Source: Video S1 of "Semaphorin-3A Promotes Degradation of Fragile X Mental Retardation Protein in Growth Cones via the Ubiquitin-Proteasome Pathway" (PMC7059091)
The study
The authors use cultured embryonic mouse neurons to test how the repulsive guidance cue Semaphorin-3A affects the RNA-binding protein FMRP in growth cones, using inhibitors of several cellular pathways, including the dynein ATPase inhibitor EHNA.

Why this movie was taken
It is the untreated or vehicle control for checking what EHNA does to transport in axons. Cortical neurons were grown as a "neuron ball", a cell aggregate from which axons extend; here axons extend from left to right, so the cell bodies lie off to the left. Live cultures were loaded with LysoTracker Red (75 nM, 1 h), which marks lysosomes, shown bright on a grey background. Single panel: the first 3 s of playback is a DIC image of the same field to identify the axons; the rest is LysoTracker fluorescence, one image per second for 1 min, played at 10 frames per second. No clock or scale bar is visible in the first and last frames; scale is not stated.

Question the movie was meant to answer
Without EHNA, do the labelled lysosomes move along the axons and, if so, in which direction and in how many of the axons?

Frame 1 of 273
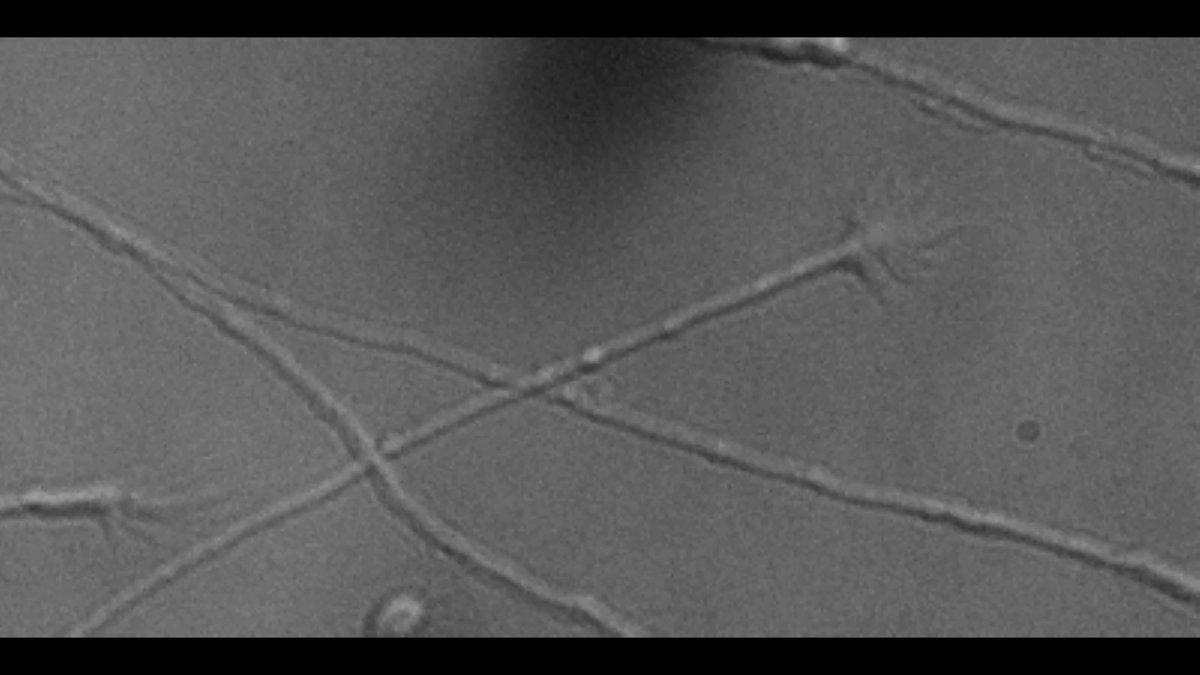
These are cortical axons growing away from a neuron ball, each a thin process packed with microtubules that carry cargo between the distant cell body and the growing tip. In axons generally, microtubule plus ends point toward the tip, so kinesins haul organelles outward while cytoplasmic dynein hauls them home. Late endosomes and lysosomes use both motors. As they mature and acidify they tend to travel back to the soma, where most degradation is completed. LysoTracker, a weak base trapped in acidic compartments, will show these organelles. Because the cell bodies lie to the left, leftward movement will mean retrograde, probably dynein-driven, transport. This control sets the baseline against which EHNA's block of dynein is judged.

For now the DIC image shows only anatomy. About five axons are visible, and they look healthy: continuous and smooth, without the beading of degeneration. Two run together before separating, and others cross. Two axons end here in growth cones with spread filopodia, consistent with active growth, while the rest pass through as shafts. A small bulge on the axon leading to the larger growth cone, near a crossing, may be a varicosity or a large organelle, but DIC cannot say whether it is acidic. Transport cannot yet be judged.

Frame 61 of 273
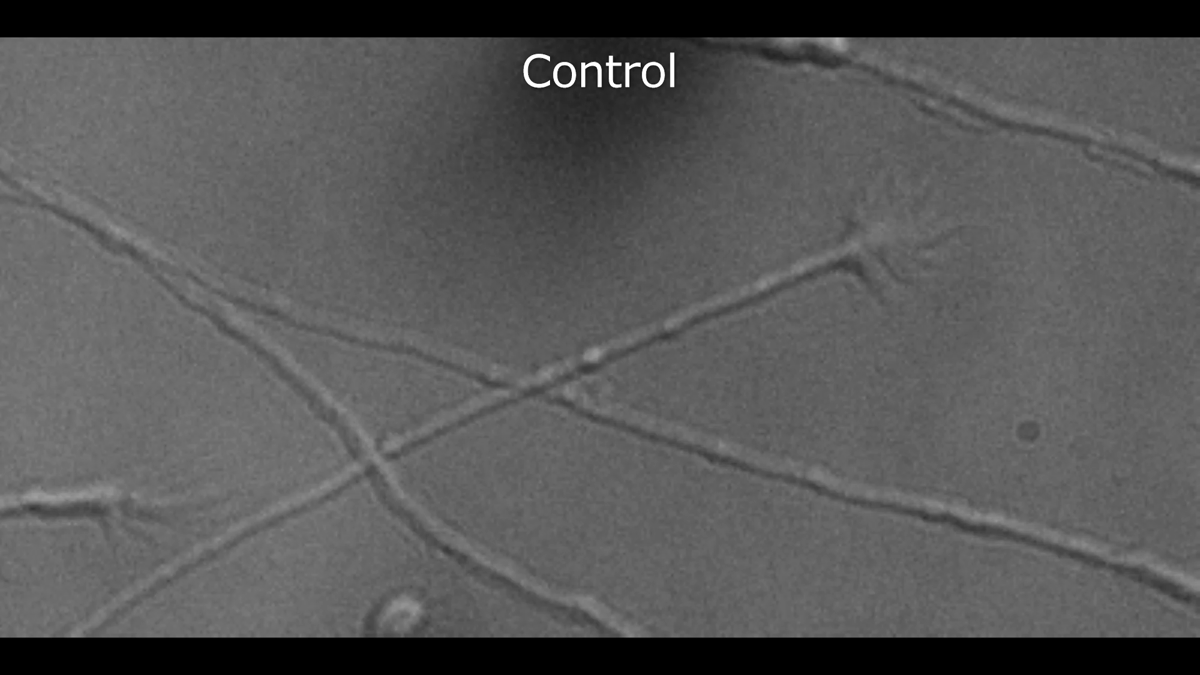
The axons show no change at all here, and that says nothing about whether their transport is running, because this is evidently one DIC image held on screen. Every filopodium on the two growth cones and the bulge near the crossing keep the same shape and position, whereas in live growth cones filopodia usually extend, bend or retract within seconds to tens of seconds. The bulge's stillness therefore cannot be read as a stalled organelle, and the spread filopodia noted earlier suit a growing tip but do not show that these axons are advancing.

The label confirms this is the control, so dynein should be free of EHNA and able to carry cargo toward the cell bodies. The image does fix each axon's course, which matters at the two crossings, where a lysosome could otherwise be assigned to the wrong axon. Direction and the number of axons with moving lysosomes await the LysoTracker signal.

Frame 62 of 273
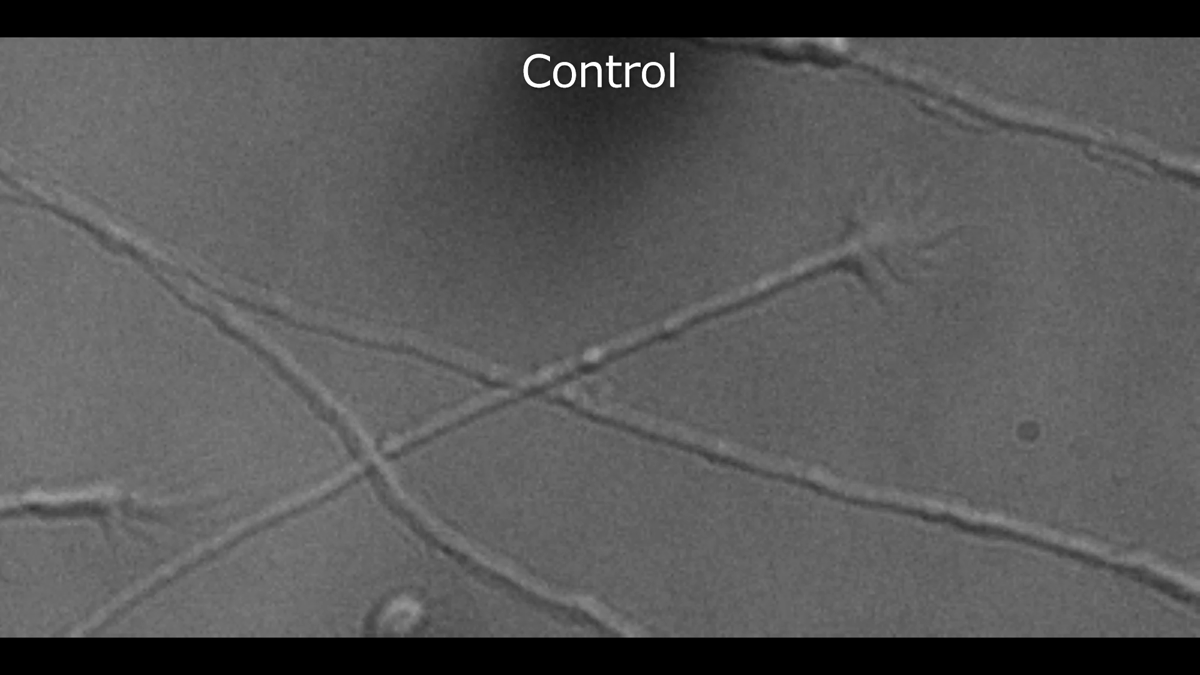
The axons and both growth cones are unchanged because the same DIC image is still on screen, so this interval says nothing about whether motors are moving lysosomes. The filopodia and the bulge near the crossing match the previous frame, and the faint differences along the shaft beyond the crossing are no more than image noise.

The anatomy does support the direction rule set out earlier. Both axons that end in view have their growth cones on the side away from the neuron ball, so in these two, leftward travel should be retrograde. The axons that pass through show no tip, so their polarity rests on the culture layout. Whether any of them carries moving acidic organelles can only be judged once the LysoTracker signal appears.

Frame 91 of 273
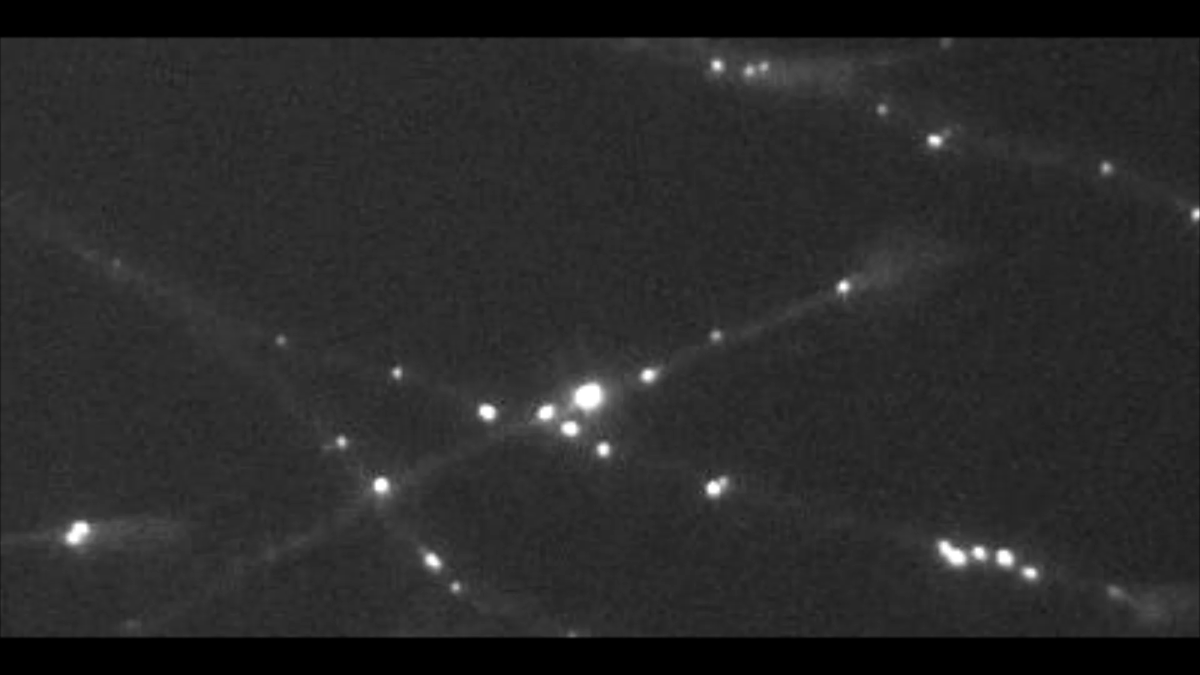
All five axons carry acidic organelles, so each has cargo whose transport could be followed. LysoTracker marks them as separate puncta strung along the shafts, as expected for individual late endosomes and lysosomes, with about five crowded together on the long axon that runs past the second crossing. Both growth cones have puncta just behind them, including a bright pair in the shorter axon, so acidic organelles reach the distal axon. The cones themselves show mainly a diffuse haze, probably weak cytoplasmic dye or autofluorescence.

The bulge near the crossing matches the brightest punctum once the offset between the two images is allowed for. It is therefore probably acidic: a large lysosome, an autolysosome or a cluster in a varicosity.

This first fluorescence view replaces the DIC still, so the new spots are not arrivals and no direction can be read yet. The punctum at the other crossing could belong to either axon.

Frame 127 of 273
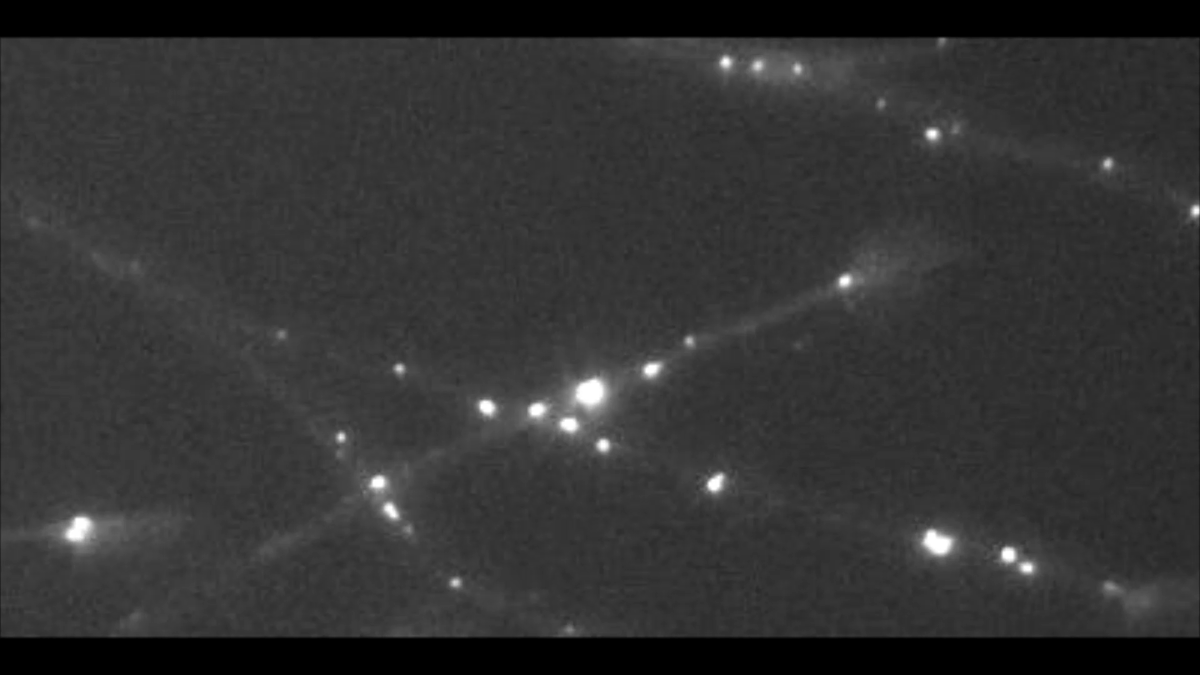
Lysosomes are now being carried along these axons, mainly toward the cell bodies, over about 12 s of real time. Beyond the first crossing, a bright lysosome waits briefly, travels quickly homeward, then slows as it nears the punctum at the crossing, with a fainter one behind it. A small punctum behind the larger growth cone also runs homeward for a few seconds, then stalls. On the long axon, one of the crowded lysosomes joins its homeward neighbours; whether they fuse or merely overlap cannot be resolved.

Such run-and-pause movement suits dynein working intermittently against kinesin, crowding or tethers, but only the EHNA comparison can test dynein's part. Dynein does not act alone: in the uppermost axon, one punctum leaves its neighbour and moves outward, probably by kinesin, before stopping.

Many lysosomes hold position, including the bright pair in the short axon and the large punctum at the bulge, so loaded cargo is not necessarily moving.

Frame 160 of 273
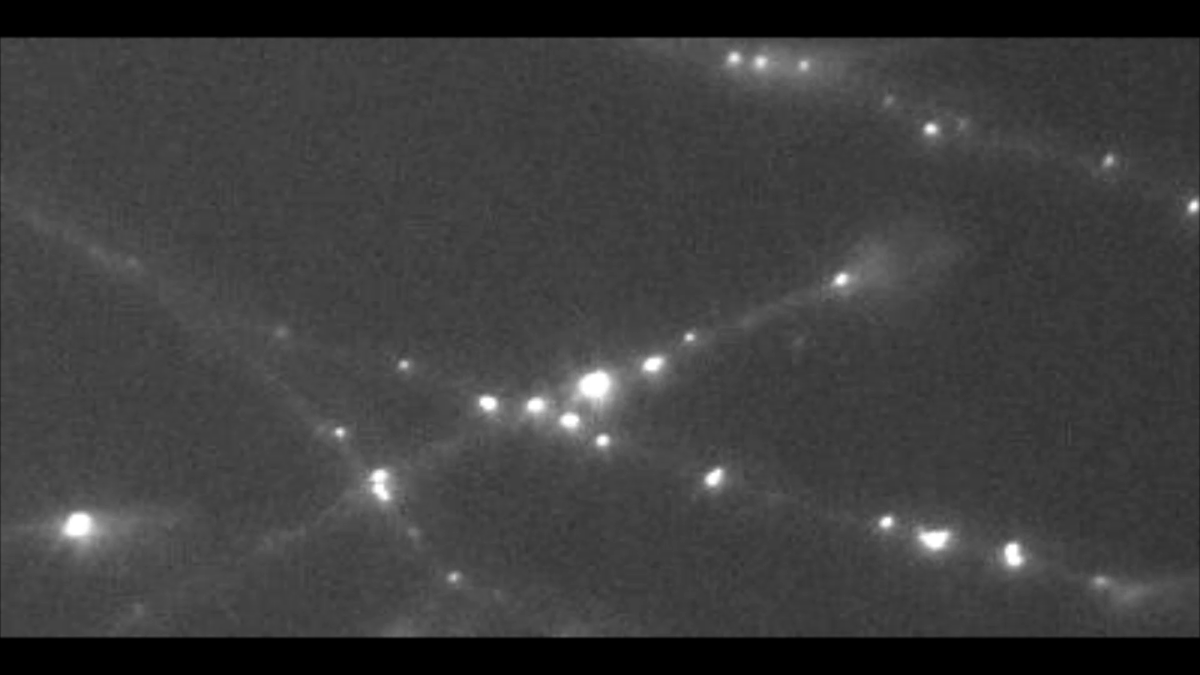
Transport toward the cell bodies continues over about 11 s, but in few lysosomes. In the long axon, a small lysosome emerges from the homeward side of the large bright cluster and moves steadily toward the soma, opening a clear gap. Its size, brightness and pace resemble those of the lysosome that joined the cluster earlier, so it probably slid past rather than fusing, although another member of the cluster or a budded fragment could look similar. Behind it, the outer of two neighbouring lysosomes moves homeward while the inner shifts slightly outward, until they touch.

At the first crossing, the lysosome that had been slowing creeps up against the punctum there, while the faint companion left behind it edges slightly outward instead. Dynein may be pulling against opposing kinesin or tethers, or meeting crowded cargo. Fusion would be possible only if both lie in the same axon, which cannot be told here. The short axon's bright pair now looks like one spot, again unresolved.

Lysosomes around the bulge show only jitter or small shifts, and the uppermost axon shows no new clear run, so motility remains selective.

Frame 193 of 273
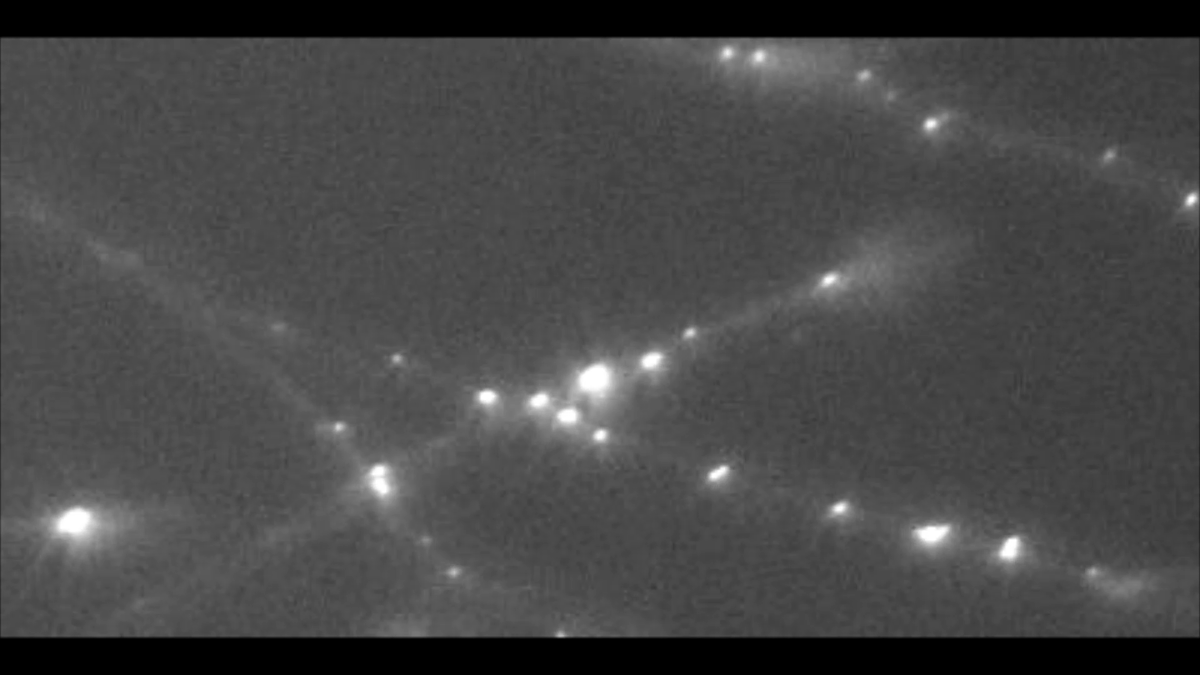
The axons are moving lysosomes in both directions. In the long axon, the small lysosome that left the bright cluster keeps heading homeward, nearly steadily for about 11 s, as expected of sustained dynein-driven transport meeting little opposition.

In the uppermost axon, probably the same lysosome that moved outward earlier resumes that course after its rest, in uneven advances. Its two inner neighbours stay behind, so this is selective transport, probably by kinesin, and the earlier stop was a pause. It covers more ground than the homeward runner. Farther out, a faint lysosome slips homeward to the brighter one beside it, so this axon carries both directions.

At the first crossing, the resident punctum makes an outward excursion of about 2 to 3 s and returns. It travels along the axon bearing the larger growth cone, whereas the lysosome that had crept up to it arrived along the descending axon. The two therefore probably lie in different axons, and their touching was overlap at the crossing, with no chance to fuse. In the descending axon, the faint companion left behind moves outward again, then stops.

The punctum at the larger growth cone's base creeps a little homeward. The large punctum at the bulge and the short axon's bright signal show no clear net run.

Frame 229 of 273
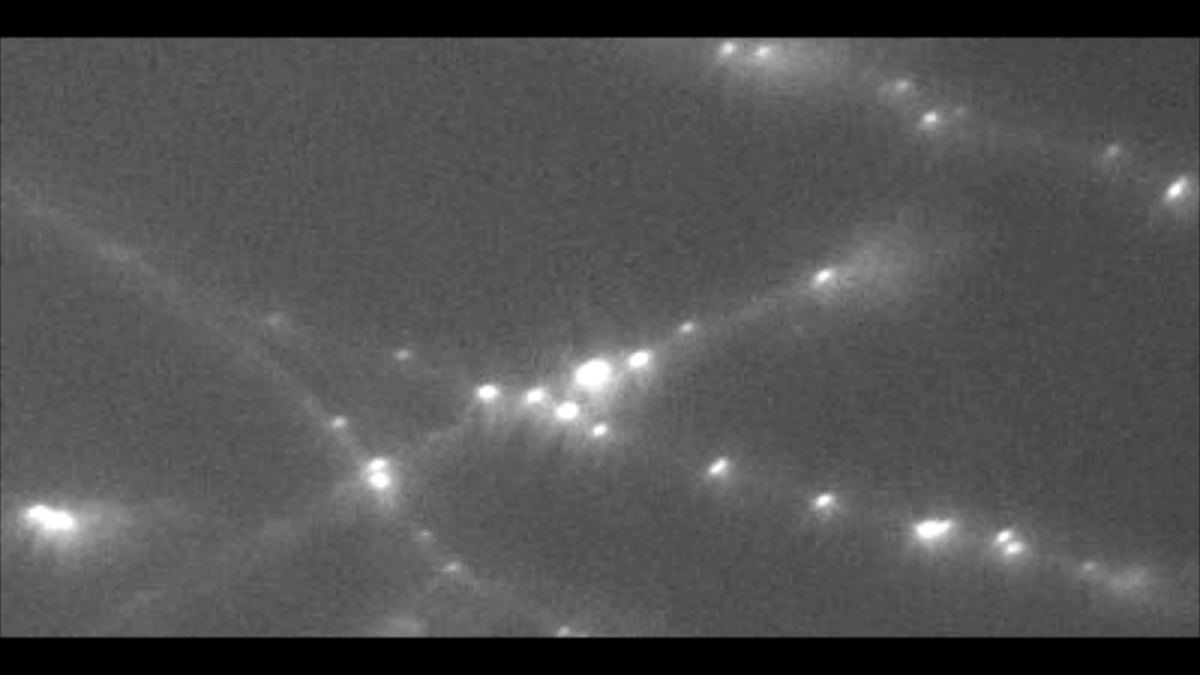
The short axon now joins in the homeward transport. Its bright LysoTracker signal, in place until now, edges toward the soma as a whole and draws out along the shaft into two lobes, the leading one stopping after a few seconds. The earlier pair had probably overlapped rather than fused, although a single organelle stretched by opposing motors or beginning to divide could look similar. A long wait followed by a short pull suggests dynein was held in check, perhaps by a tether, then briefly won.

In the long axon, the homeward runner continues but slows markedly. Behind it, the two lysosomes that touched are resolved again, side by side, so that contact was reversible. A lysosome just beyond the bulge creeps homeward toward the large punctum, which stays put.

In the uppermost axon, the outward traveller pauses and then jumps again, again suggesting intermittent kinesin drive. At the edge of view, another lysosome moves slightly homeward, so the same axon carries both directions.

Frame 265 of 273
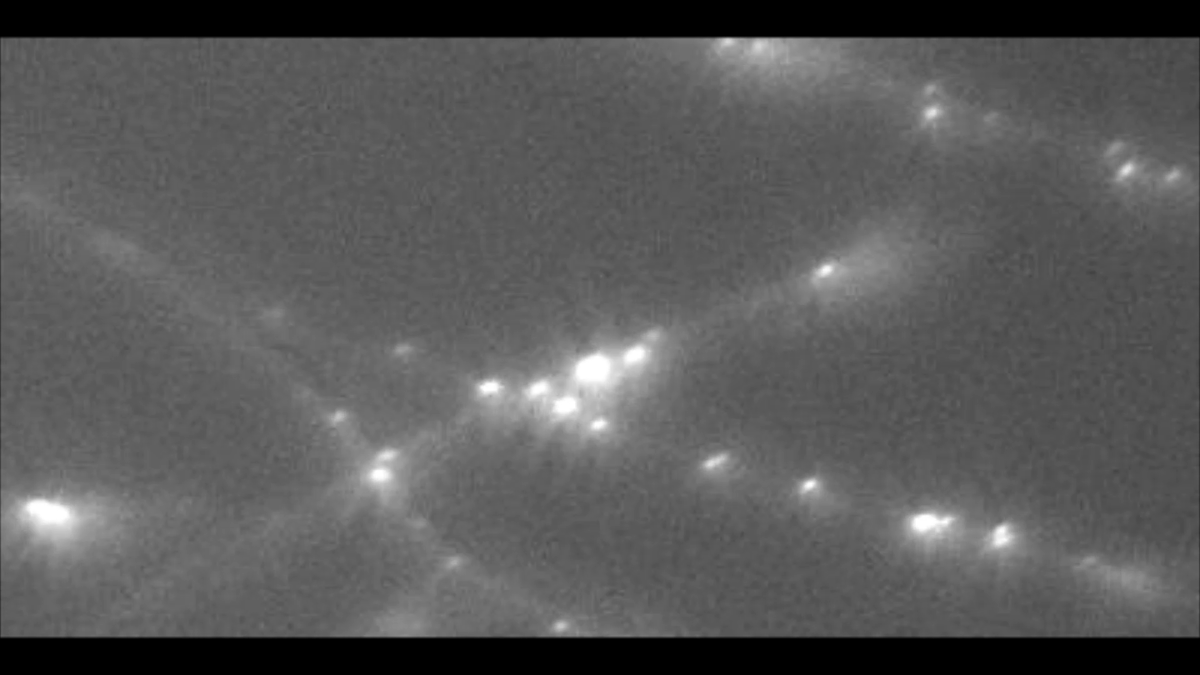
The axons end the minute still transporting mainly homeward, with kinesin probably active alongside. In the uppermost axon, the bright signal at the edge of view separates into two lysosomes. The brighter shuttles outward and back for several seconds, then runs quickly toward the soma and slows near a resident punctum, while the dimmer stays. Such a reversal before the run suggests kinesin and dynein contesting one organelle. Farther inward, the earlier outward traveller draws level with a stationary lysosome and stops, and a faint neighbour also shifts outward.

Behind the larger growth cone, the punctum that had stalled rests for about 8 s, then resumes its homeward course toward the bulge cluster, so its motors were paused, not lost. At the first crossing, the resident punctum again starts outward along this same axon. In the long axon, the homeward runner creeps on. Ahead of it, a stationary pair of lysosomes looks drawn out, but isolated puncta are lengthening along a similar diagonal as the image blurs, so this shape gives no evidence of opposing pulls.

The short axon's signal keeps its two lobes and makes little further progress. Over the minute, all five axons have shown some homeward displacement, though brief in the short one. This fits dynein transport without EHNA, but does not by itself identify dynein.

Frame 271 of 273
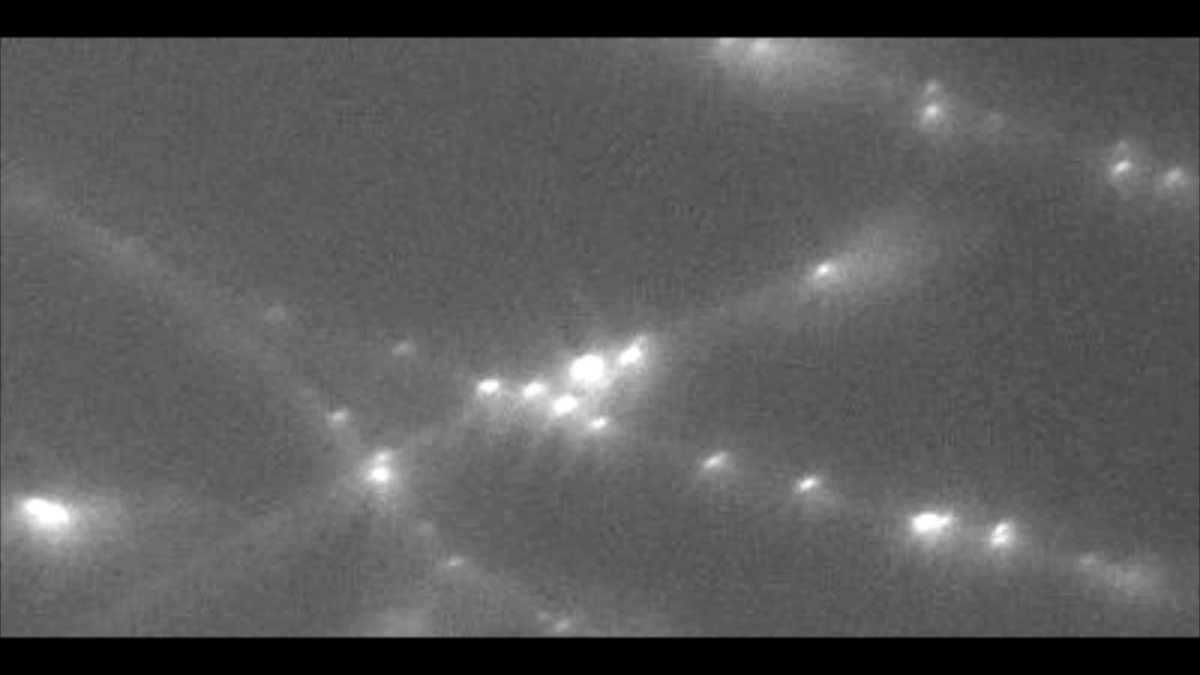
Over these last 2 s or so, transport carries on at small scale. Just outside the bulge, a faint lysosome, probably the one that had resumed its homeward course behind the larger growth cone, keeps moving toward the soma and closes up on its brighter neighbour. That neighbour, the large punctum and the next lysosome inward also shift slightly homeward, together, while lysosomes in the crossing axon hold position. This rules out whole-field drift, but several organelles moving in step could mean the axon shaft shifted locally rather than that dynein pulled each one.

At the first crossing, the resident punctum comes back from its second brief outward trip along the growth-cone axon, while the lysosome that had arrived along the descending axon stays put. Repeated trips out and back suggest that opposing motors are nearly balanced on it, or that it is loosely tethered. The long axon's homeward runner, the short axon's bright signal and the punctum at the larger growth cone's base make no clear progress. Such a short interval leaves the baseline unchanged: mostly homeward, intermittent and selective transport, whose dependence on dynein still needs the EHNA comparison.

